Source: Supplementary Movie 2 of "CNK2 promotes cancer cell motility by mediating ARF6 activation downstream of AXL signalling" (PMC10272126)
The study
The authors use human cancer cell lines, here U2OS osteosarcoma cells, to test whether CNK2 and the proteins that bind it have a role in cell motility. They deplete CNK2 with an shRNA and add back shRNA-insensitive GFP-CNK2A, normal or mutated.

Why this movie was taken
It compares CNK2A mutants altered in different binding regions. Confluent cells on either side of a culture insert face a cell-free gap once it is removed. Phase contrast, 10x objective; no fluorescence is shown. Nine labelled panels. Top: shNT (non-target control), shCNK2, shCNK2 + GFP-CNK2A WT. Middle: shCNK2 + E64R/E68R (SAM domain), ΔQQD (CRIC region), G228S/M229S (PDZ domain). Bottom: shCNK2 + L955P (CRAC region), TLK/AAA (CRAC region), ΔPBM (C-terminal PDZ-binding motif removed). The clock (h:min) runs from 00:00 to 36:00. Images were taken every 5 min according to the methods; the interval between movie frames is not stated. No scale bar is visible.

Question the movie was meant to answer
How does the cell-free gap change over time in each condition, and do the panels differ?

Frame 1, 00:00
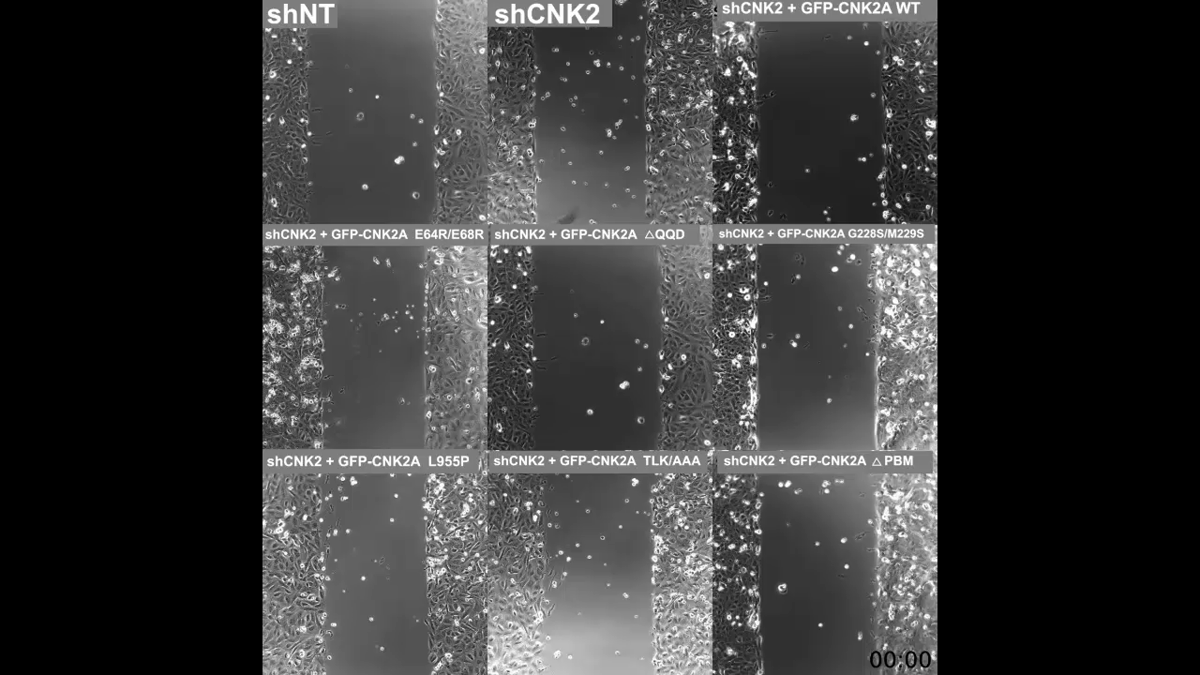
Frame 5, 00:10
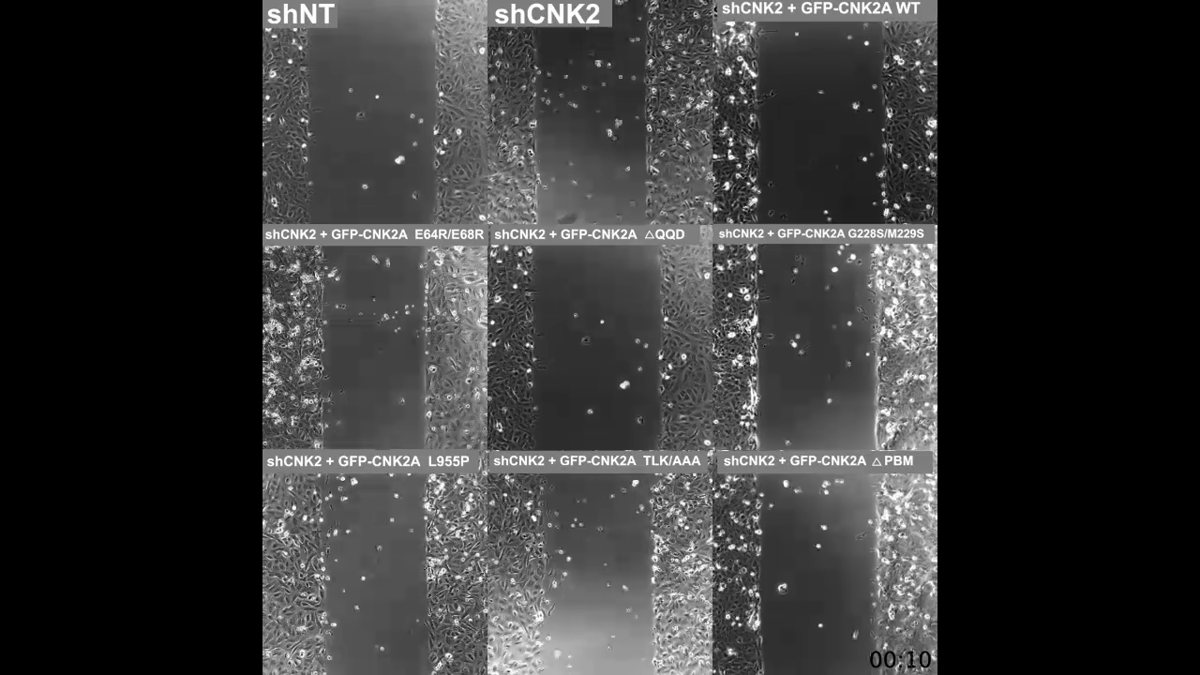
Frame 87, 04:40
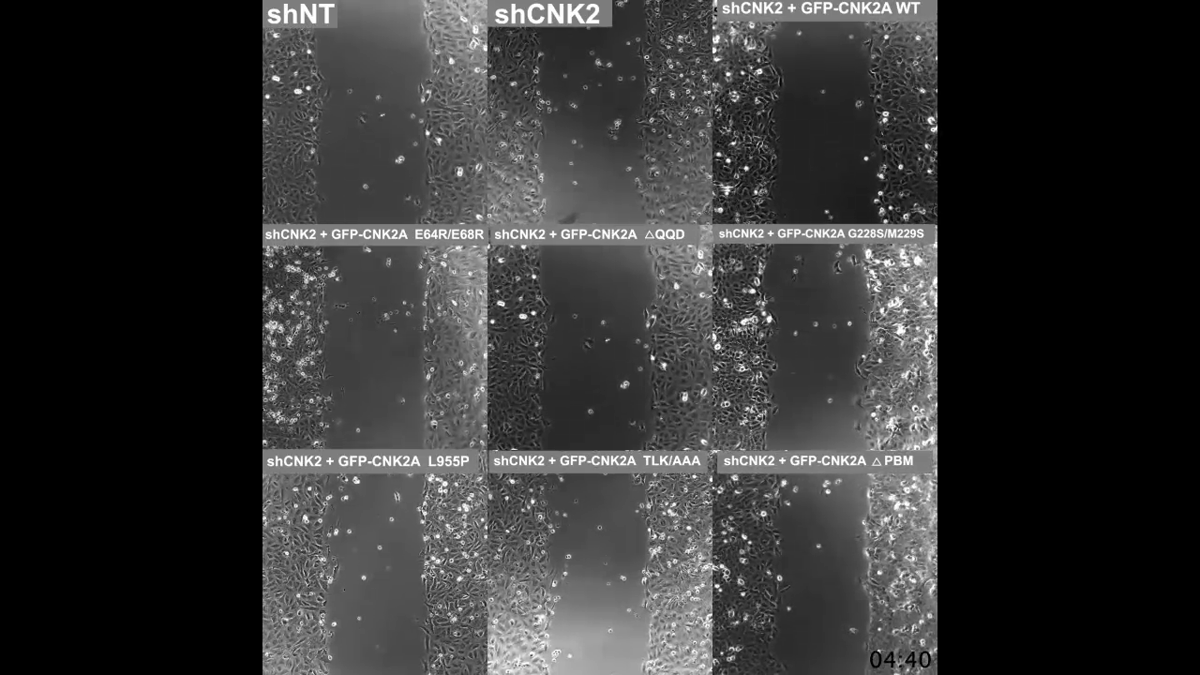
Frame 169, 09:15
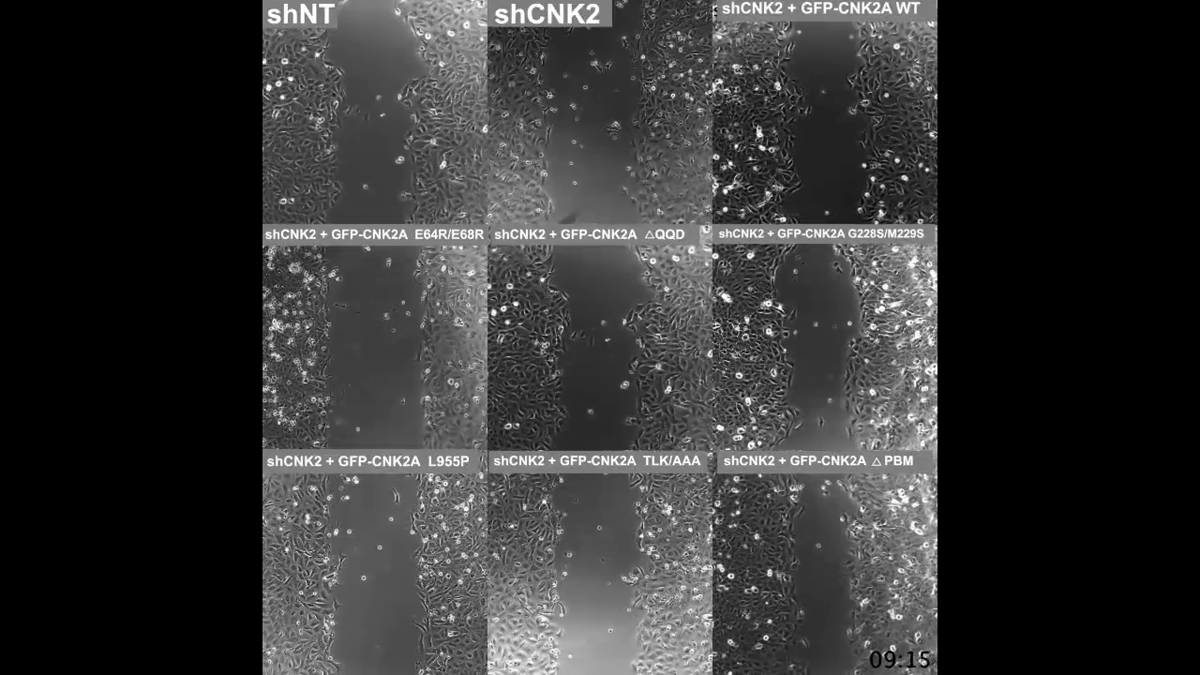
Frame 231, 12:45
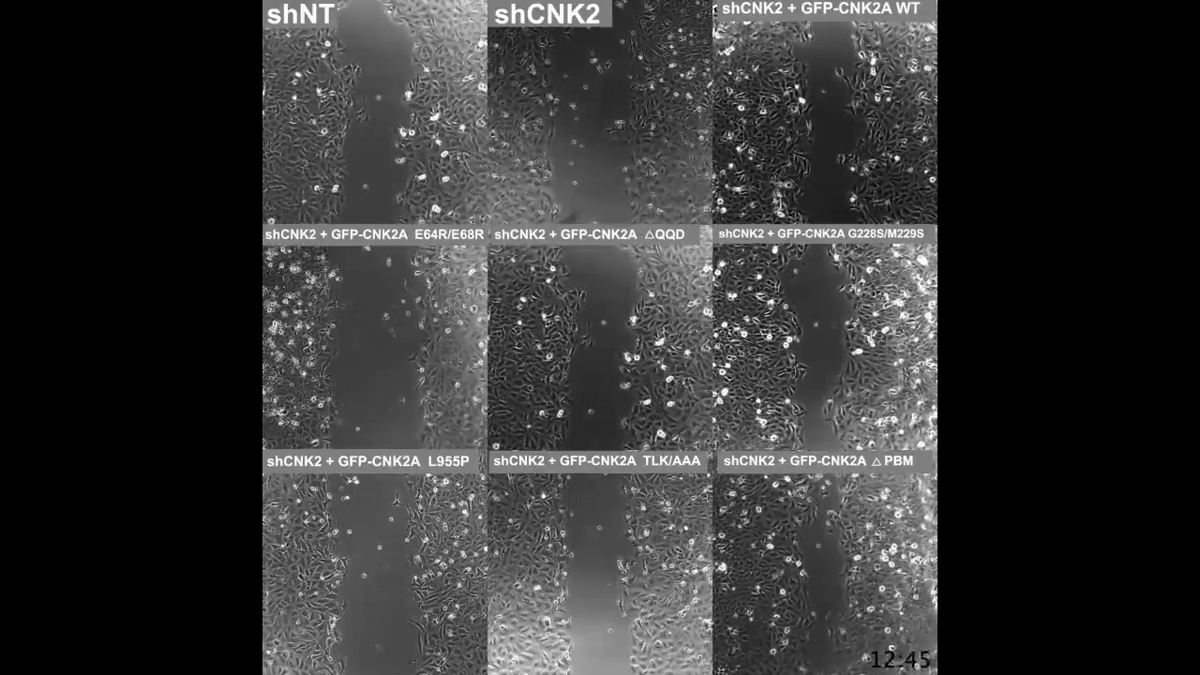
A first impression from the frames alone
The control and the CRIC mutant appear to be one recording. Loose cells in the gap, edge contours, the late dome-shaped opening and the bright round cells match between the two panels throughout, with only brightness differing. Two wells cannot share individual cell histories, so this movie holds either no independent control or no CRIC-mutant data. The apparent full rescue by ΔQQD cannot be used. An assembly mistake is the simplest cause.

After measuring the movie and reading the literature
Control and CRIC-mutant panels show the same recording
In the movie comparing CNK2 mutants, and in the matching printed figure, the panels labelled "control" and "ΔQQD mutant" show the same field of cells with different brightness and contrast, so one of the two conditions is not actually shown.

A rescue experiment needs each well to be its own population of cells. In this movie two of the nine panels are not. The one labelled shNT (control) and the one labelled ΔQQD (CNK2A with a CRIC deletion that weakens MAP4K4 binding) show the same cells doing the same things for 36 hours. Three things cannot be tested here: which label is right, how it happened, and whether the plotted numbers are affected.

The measurements leave little room on identity. Normalised for local contrast, the panels correlate at 0.909-0.974 in 325 of 325 decoded frames, with zero displacement in 82 of 82 sampled frames; the other 35 panel pairs never exceed 0.094. Of 1,403 bright-cell detections, 1,264 coincide within 1.5 pixels, against 2-3% in any other panel. The match is not perfect, but the leftover is fine-grained, as lossy copies of one panel would give, and the image patches at all 138 unpartnered detections correlate at 0.85 or more. None of the three other movies shows a duplicate at the scales and times tested.

The first reader suggested an assembly mistake. The paper adds something: Fig. 3m prints the same field under both labels. Twenty-nine of 29 cells read from either picture map onto both movie panels, against 5-9 on the other seven. Contrast and traced edges differ slightly between the two prints. I infer that the recording was adjusted and traced under two names before the movie was tiled. A wrongly named or wrongly picked file is likely; intent cannot be read from pixels.

What does it cost? The movie and Fig. 3m offer one picture for two conditions. The headline claim, that E64R/E68R and L955P fail to rescue, uses distinct recordings and still contrasts with the WT, G228S/M229S and ΔPBM panels, which close. The weakened point is narrower: MAP4K4 depletion slows migration, ΔQQD disrupts MAP4K4 binding (Fig. 3k), and ΔQQD's rescue is what sets that interaction aside. The rescue is also plotted as three points at 100% closure and as velocity, so it is not refuted. Source Data and raw files with metadata would settle it.

The passages I read do not mention the duplication, and two searches returned no correction. It is a known kind of error, the "simple duplication" of PMC4941872, considered the kind most likely to be honest. It is worth telling the authors, and it is not a biological finding; hence the low score.

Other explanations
1) Two wells that look alike: excluded; 35 of 35 other pairs ≤0.094 and chance cell coincidence 1-3% against 90%; <0.1%. 2) Neighbouring fields or repeat scans of one well: offset 0 px in 82 of 82 frames and lag 0 in 323 of 325; <1%, and it would still be one well under two labels. 3) Video decoder or compression copying: steady grey-level map, and the printed figure independently shows the same duplication; <0.5%. 4) Intentional shared control: the panels carry different condition labels and the legend and passages read mention no sharing; <1%. 5) A tiling slip confined to the movie: contradicted by Fig. 3m, unless the figure error arose separately; about 3%. 6) Duplication also in the Fig. 3n values: untested; both conditions include 100% points, so the plot fits either case.

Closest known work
Nearest result: PMC10272126 (source, opened) prints the same duplication in Fig. 3m without remark; two searches returned no correction, which does not exclude one elsewhere. Nearest in kind: PMC4941872 (opened), which defines category I "simple duplication" (identical panels purporting to be different conditions), calls it the category most likely to be honest error, and found it in 230 of 782 problematic papers. Left as new: only this instance, in a time-lapse as well as a still. PMC10300198 (opened), MAP4K4 in collective migration, contains no mention of CNK2 or CNKSR and does not test ΔQQD. PMC7109135 (abstract only): CNK2 and TNIK in neurons, no migration rescue.

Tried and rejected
Time-lag test; all-pairs and displaced negative controls; flips and rotation across four movies; lossy re-encoding as positive control; search for cell-level residuals (none at four frames); local check of the bright cells without a detected partner; mapping of Fig. 3m cells onto every movie panel. The cell coordinates from the figure were read by eye, the second set knowing the first, so the figure-to-movie match with its seven control panels is the stronger test. The gap-area measure counts flat regions and is used only to compare panels. Illumination and blot batches were considered for deciding which label is right, but no measurement was made; left open.

